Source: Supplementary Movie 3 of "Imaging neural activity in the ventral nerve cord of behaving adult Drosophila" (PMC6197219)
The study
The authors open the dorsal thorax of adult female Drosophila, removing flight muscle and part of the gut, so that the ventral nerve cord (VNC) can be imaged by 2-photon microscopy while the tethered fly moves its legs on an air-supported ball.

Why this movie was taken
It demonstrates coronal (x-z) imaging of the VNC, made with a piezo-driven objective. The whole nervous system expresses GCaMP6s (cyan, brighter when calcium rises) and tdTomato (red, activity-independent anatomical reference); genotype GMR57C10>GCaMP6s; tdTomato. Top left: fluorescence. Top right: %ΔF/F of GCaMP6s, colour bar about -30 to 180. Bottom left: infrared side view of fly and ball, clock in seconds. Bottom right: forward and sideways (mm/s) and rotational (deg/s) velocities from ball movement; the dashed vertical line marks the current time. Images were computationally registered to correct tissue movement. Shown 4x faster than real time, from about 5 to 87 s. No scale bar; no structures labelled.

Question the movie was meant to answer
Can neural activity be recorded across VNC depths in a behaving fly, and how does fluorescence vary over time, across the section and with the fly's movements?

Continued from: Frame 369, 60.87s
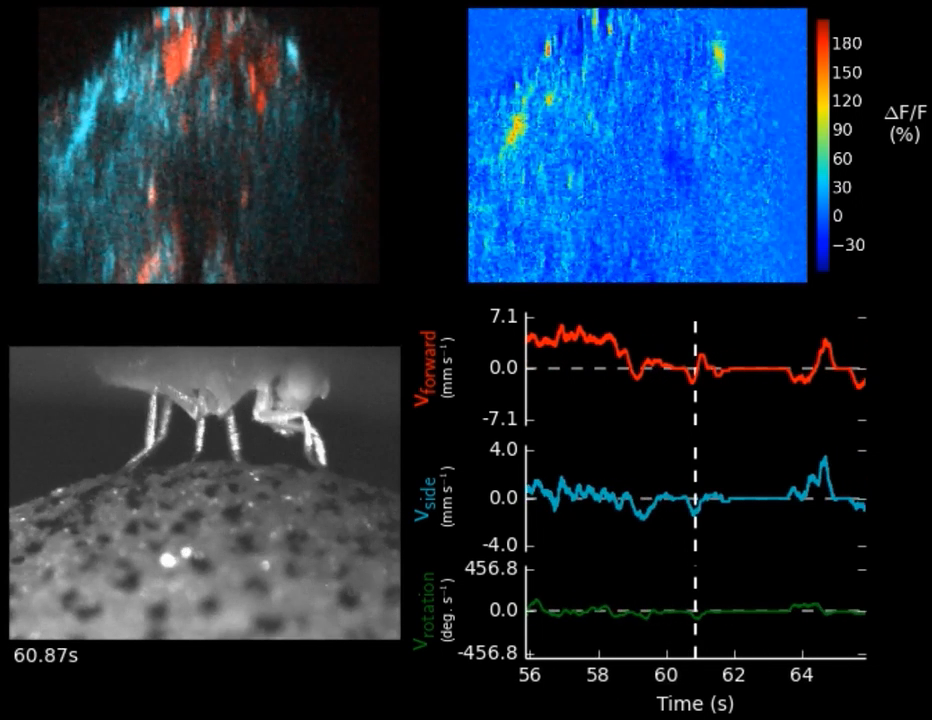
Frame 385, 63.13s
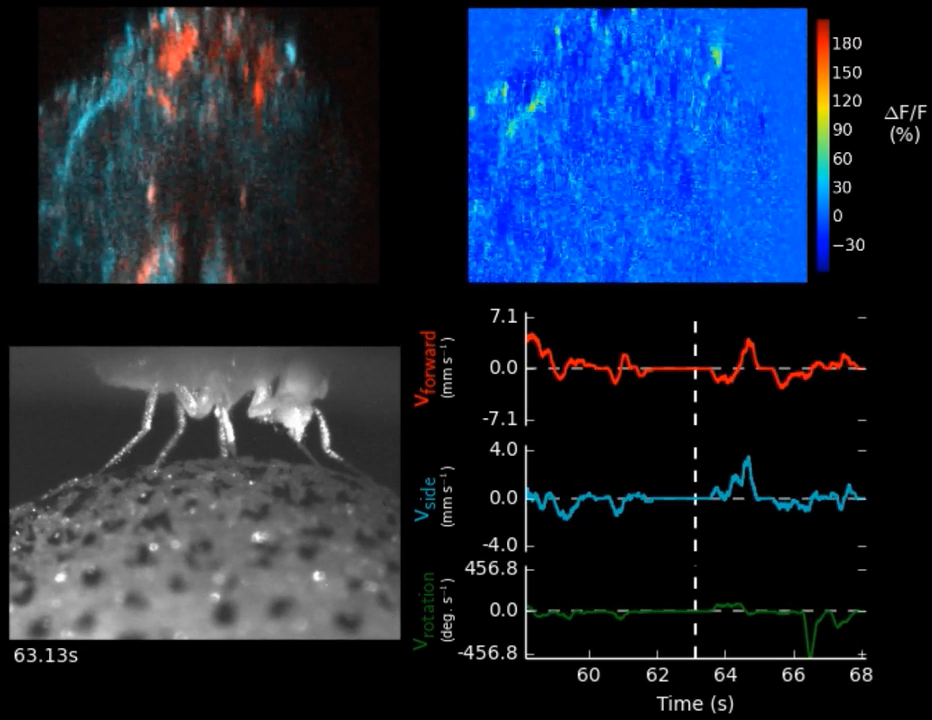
Neurons in both halves of the cord lose calcium after a last small step, and the standing fly extends its proboscis again. The dominant half's average falls from about 7% at 61.4 s to −2% at 63.0 s, and the opposite half's from about 3% to −1%. The lateral streak dims at 61.20 s, then brightens to about 150% at 61.53 s, just after a forward movement of roughly 2 mm/s, and falls steadily to about 60–90% by 63.13 s once the ball stops near 61.8 s. With tdTomato outlines fairly stable through 62.80 s, most of this decline is probably real calcium loss reported through slow GCaMP6s decay. Dorsal hotspots stay quiet, so a step this brief does not recruit them as walking does.

The proboscis pushes out below the head at about 62.3–62.4 s, after the decline has begun, and stays out to 63.13 s, as in the stand at 26–29 s. It again brings no broad rise.

The opposite spot holds near 100–130% through 62.80 s before weakening. Its neurons might fire tonically during standing, but if the spot often leaves the plane, its calculated baseline would be too low and it would look active whenever it returned. By 63.13 s the curved band is again distinct in GCaMP6s with little ΔF/F, supporting resting indicator as its source.

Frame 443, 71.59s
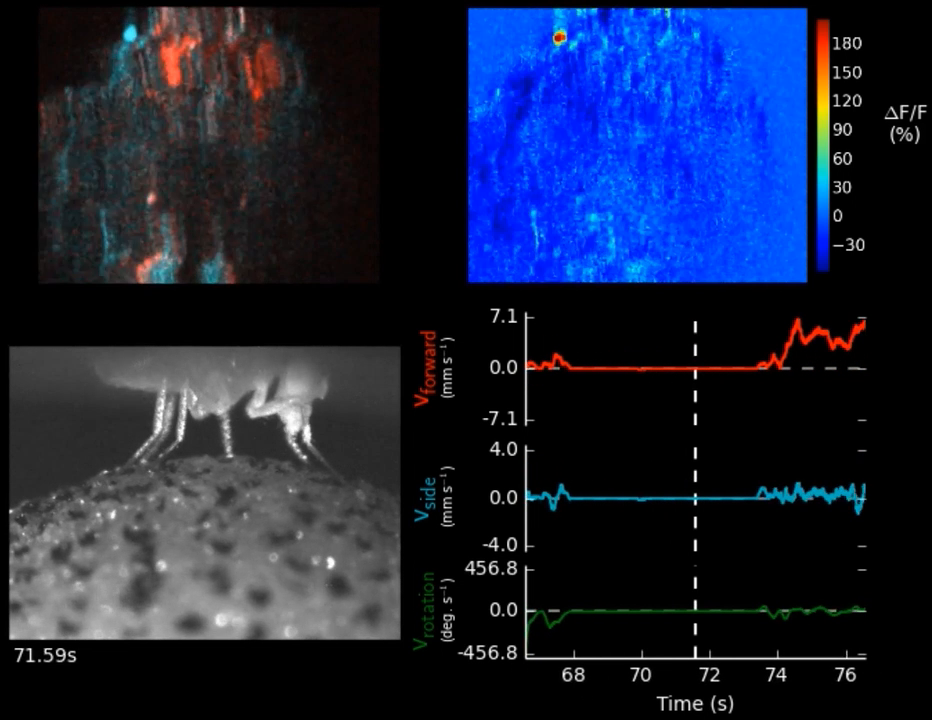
Neurons in both halves of the cord recover partly during about four seconds of stepping, then lose calcium steadily through a long stand. From about 63.6 to 67.9 s the fly backs, bursts forward and sideways at 64.7 s, backs again and makes a large turn near 66.5 s. The dominant half's average rises from about −8% to 5%, with the lateral streak at about 50–100% and dorsal hotspots barely responding. The opposite spot stays near 70–140% throughout, so leg movement alone does not displace it.

Once the ball stops, the average falls smoothly to about −18% by 71.59 s, and the opposite half's from about 2% to −10%, while the tdTomato tract hardly dims. The fall begins before the proboscis extends at about 68.7 s.

The pattern itself changes abruptly at 69.52 s, roughly 0.8 s after that extension. One compact dorsolateral site jumps above 180% as the opposite spot fades; they exchange at 69.92 s and again at 70.39 s, after which the compact site mostly persists. Its peak lies just beside the walking hotspot, in what looks like the same GCaMP-bright structure, slightly displaced. Tissue has probably shifted, perhaps because the extended proboscis or gut pulls on the cord. Tonic firing is less likely, given the rapid switching.

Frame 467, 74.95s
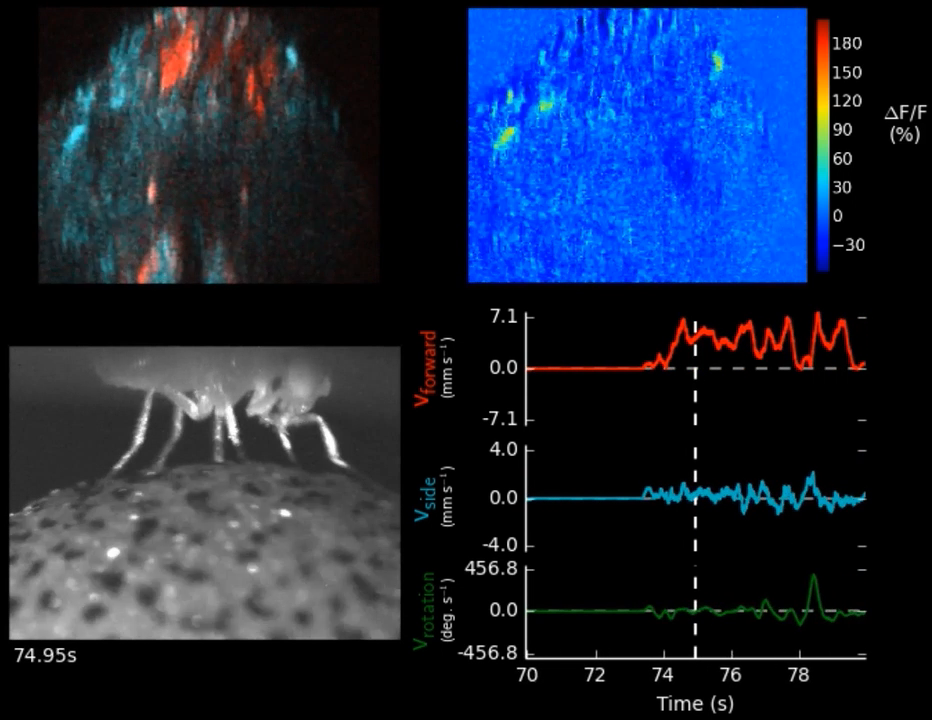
Neurons across both halves of the cord begin to recover as the fly leaves its long stand, with the lateral, probably leg-associated part leading. While the fly stands, the halves reach their lowest averages so far, about −21% and −13%. The compact dorsolateral site nearly vanishes at 72.02 s as the opposite spot appears, then exceeds 180% again by 72.5 s as that spot disappears. Such a rapid exchange is again better explained by two tissue positions than by alternating firing.

The proboscis retracts at about 73.5 s as the first small movements begin and the front legs are repositioned. By 74.02 s the compact site is gone and the opposite spot is back, before speed peaks near 6–7 mm/s at about 74.5 s. The dominant half's average climbs to about −3% by 74.95 s. The lateral streak accounts for much of this, reaching roughly 80–110%, while dorsal signals remain near baseline.

Lateral recruitment clearly precedes dorsal here, unlike the 29 s and 33 s bouts, where the regions rose together. The changed tdTomato outlines at onset leave it uncertain how much of the lateral jump is calcium and how much is the streak returning to the plane.

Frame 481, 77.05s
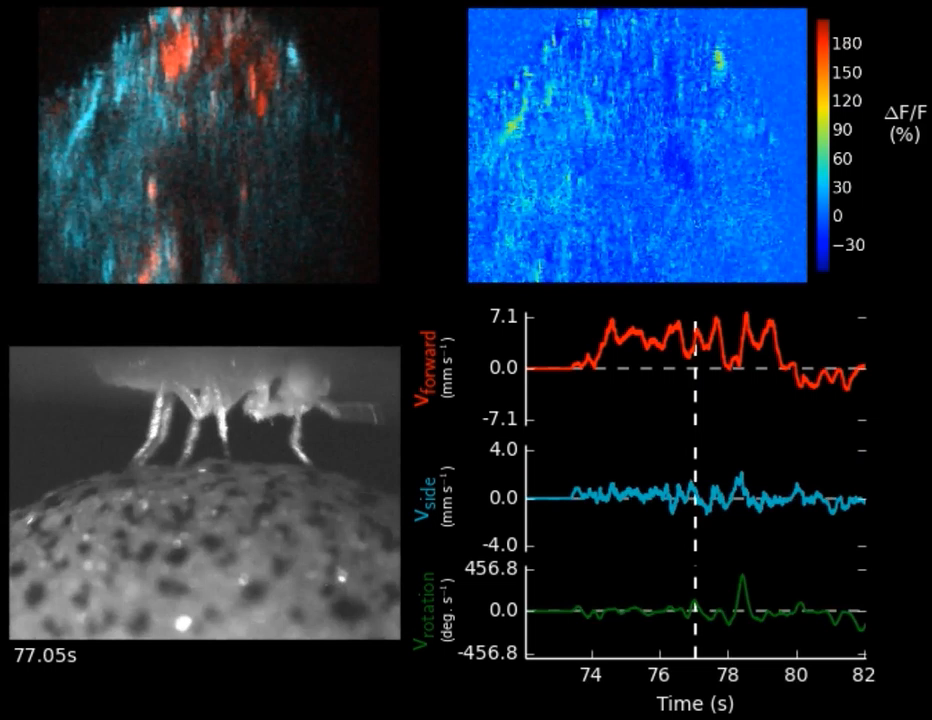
Neurons in both halves of the cord continue to recover from the long stand as walking goes on. The dominant half's average rises from about −3% to 8% and the opposite half's from about −4% to 1%, through two seconds of forward walking at about 2–7 mm/s. The response looks modest, but it started from about −21%, so the total gain since walking began is larger than in the 33–35 s walk, which started near baseline. A deeper resting state probably explains much of the difference.

The lateral group stays raised, near 80–120% in most views. Dorsolateral and dorsal sites strengthen gradually, reaching about 110–150% by 76.65 s.

By 77.05 s those hotspots have largely gone, although the fly is re-accelerating to about 5 mm/s after a brief slowing and small turn. A loss within half a second is faster than GCaMP6s would normally decay. The opposite spot, absent at 76.65 s, returns at the same time, the half average does not fall, and a long curved GCaMP6s band reappears with mostly low ΔF/F. Displacement therefore probably explains much of this last change, perhaps driven by stepping.

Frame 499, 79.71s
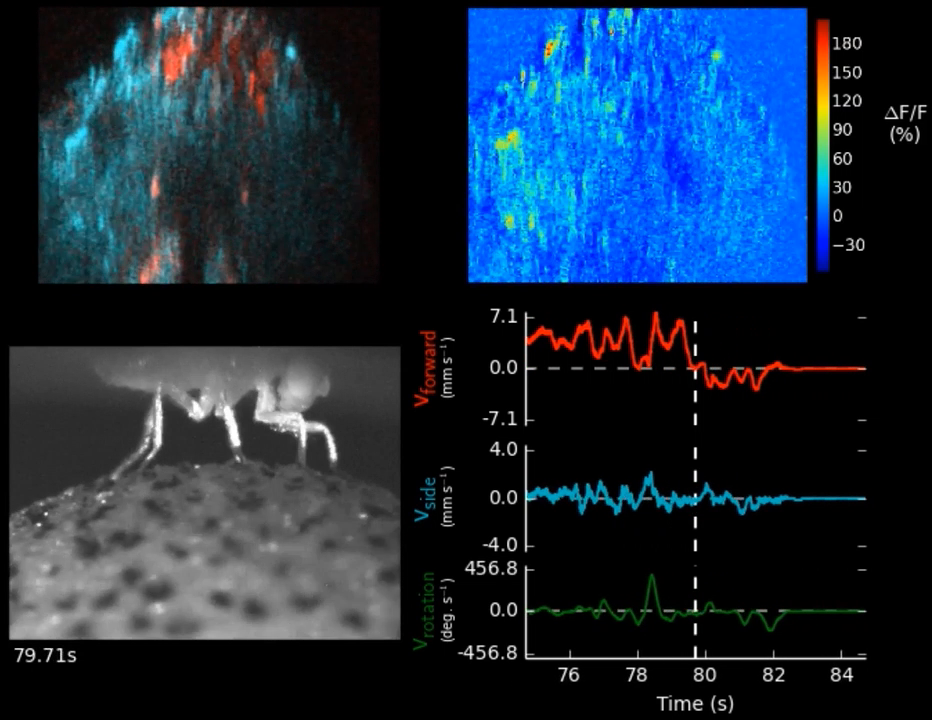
Neurons in both halves of the cord are recruited more strongly as this walk continues. The dominant half's average rises from about 8% to 15% and the opposite half's from about 1% to 5%, with the lateral group at 120–150% and dorsolateral hotspots at about 150–180% in parts by 78.38 s. That view falls at the peak of a roughly 400 deg/s turn just after a near-halt. GCaMP6s rises too slowly for the turn alone to explain it, so earlier stepping probably contributed.

The hotspots do not stay high, however. At 78.68 s the dorsal sites weaken and the opposite spot returns to over 100%, then both reverse by 78.95 s, while the average hardly changes. A swing that quick probably reflects displacement. The continuing climb of the average through forward bursts near 7 mm/s is better evidence of sustained recruitment, and shows that this walk's response was still building up.

By 79.71 s forward speed has just reached zero, but the average is still about 15%. Spots ventral to the lateral group are raised to about 80%, and one dorsal hotspot persists at about 120–180%, plausibly through slow indicator decay. The opposite spot is partly back, again suggesting some tissue shift.

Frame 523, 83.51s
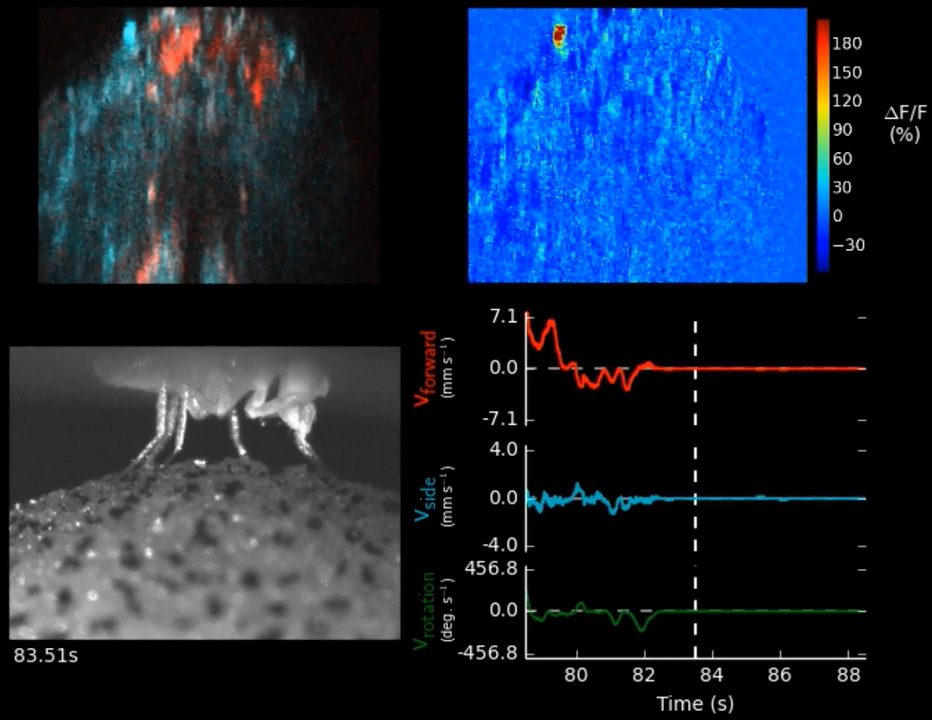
Neurons in both halves of the cord stay as active while the fly backs as they were in forward walking, then quieten as it stands. Through backing from about 79.9 to 81.0 s the dominant half averages 14–18% and the opposite half about 5–7%, with the lateral group near 120–150%. Ongoing stepping in either direction thus seems to sustain the signal.

At 81.5–81.6 s, still backing, almost everything looks weak and the average drops to about 3%, but it is back to about 12% by 81.84 s. GCaMP6s cannot fall and recover so fast, and the opposite spot flares while tdTomato outlines change, so this dip is probably a tissue shift. After a further turn the streak stands at about 120–150% at 82.34 s, then fades to about 90% by 82.84 s with the ball still, plausibly through indicator decay.

The proboscis extends at about 82.7 s. By 83.44 s both halves have fallen to about zero, the streak and opposite spot are gone, and one compact dorsolateral site exceeds 180%. As at 69.5 s, the site appears under a second after proboscis extension, which strengthens the case for a recurring tissue position. A low calculated baseline could inflate its ΔF/F.

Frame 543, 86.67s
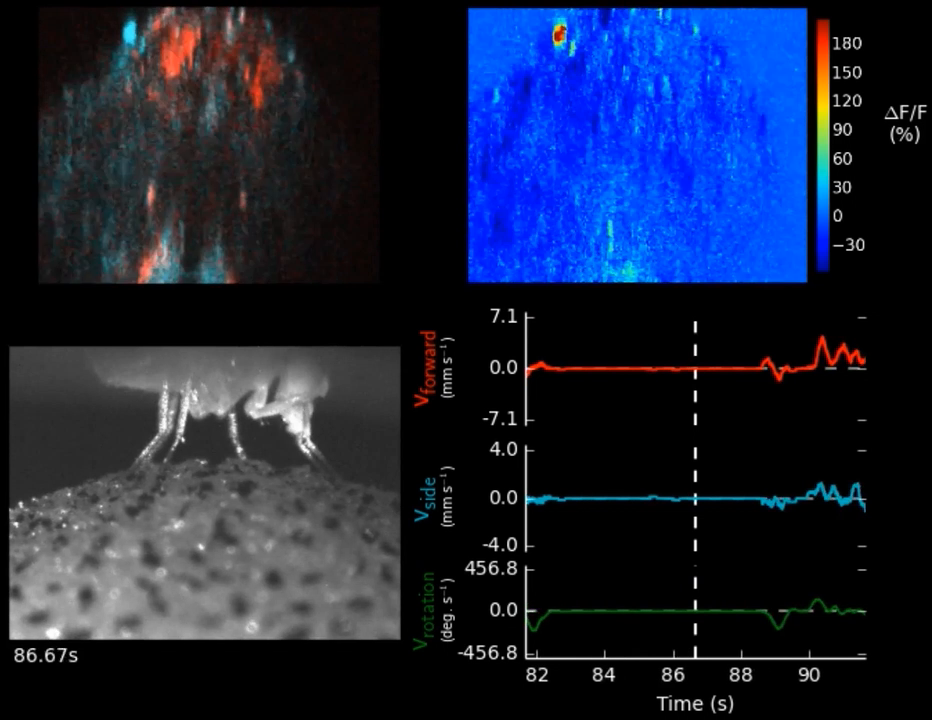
Neurons across both halves of the cord sink toward their resting level, with little drive apparent while the fly stands with its proboscis extended. The ball stays almost motionless and the legs barely move. The dominant half's average falls from about zero to −18%, much of its lateral part reaching 20–40% below baseline by 86.67 s, and the opposite half falls to about −10%. Measured as GCaMP6s brightness, both halves have roughly halved since movement ended, while the tdTomato tract is unchanged, so this is probably real calcium loss.

The decline slows as it proceeds, roughly as a single decay of about two seconds. That is near the slow end of reported GCaMP6s kinetics [PMC4177405], so indicator decay after firing stops could explain most of it; a further fall in background firing is possible but not required.

The compact dorsolateral site shrinks briefly at 84.3–84.6 s but otherwise stays near or above 180%. Its peak sits beside the walking hotspot, in the same GCaMP-bright structure, so a stable displaced position while the proboscis is out is the likelier explanation; tonic firing cannot be excluded. A weak ventral rise near the midline at 86.67 s is too small to interpret. The velocity traces show movement resuming only near 88.7 s, so any premovement activity remains untested.

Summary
The ventral nerve cord turns descending commands and leg sensory input into motor output. Pan-neuronal GCaMP6s pools calcium from many cells, smoothing spiking over roughly a second or more.

Calcium in both halves rose and fell together. One half looked dominant, but it was brighter in both markers, and the opposite half followed the same course at smaller ΔF/F. The averages rose whenever the fly moved, held a plateau through the long walk (40–59 s), stayed up during backing (80–81 s), and sank in each stand (25–29, 62–63, 68–73 and 82–87 s), with decay times of about two seconds. By 73.7 s and 86.7 s the dominant half averaged about 20% below baseline while tdTomato stayed steady. In these stands the fly extended its proboscis.

Single hotspots were less trustworthy. Dorsal sites reached 150–200% mainly in walking, but many switched on and off between images about 0.4 s apart, opposite to a spot in the other half, as tdTomato outlines changed. Much of that switching is probably tissue displacement.

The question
Yes, with limits. Recording across depths in a behaving fly works, and the link to movement is strong: whether the fly is moving, smoothed over about two seconds, predicts the average of each half closely (correlations about 0.96 and 0.94), and still does after allowing for tdTomato shape (about 0.9). Forward speed or turning alone predicts it less well. Calcium varies across the section too, with the strongest signals in lateral and dorsal sites. Registration left residual displacement, so rapid local changes, cell types, true left–right differences and activity preceding movement cannot be resolved from this one fly.

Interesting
First, the whole section behaves like a slow moving-or-still signal, largely indifferent to speed or direction. Many ascending neurons similarly encode walking or resting rather than joint angles [PMC10076225]. It could reflect such states, leg feedback, or only slow indicator kinetics. Confidence is high for the pattern and low for its source. Repeat with faster indicators and with ascending, sensory or motor driver lines separately.

Second, proboscis extension preceded a compact dorsolateral signal above 180% by under a second in the stands at 69 and 83 s. The oesophagus may pull on the cord, or proboscis-related neurons may fire; some ascending neurons encode proboscis extension [PMC10076225]. The site's switching within 0.4 s, and its flashes at 31.4 and 32.7 s without extension, favour displacement. Confidence in a neural origin is low. A calcium-insensitive GFP control and an immobilised proboscis would separate these.

Third, lateral signals led dorsal ones by about 0.7 s after the long stand (73.6 s), but not at 29 or 33 s. This could be ordered recruitment or the streak returning to the plane. Confidence is low. Average many walking onsets with volumetric imaging.

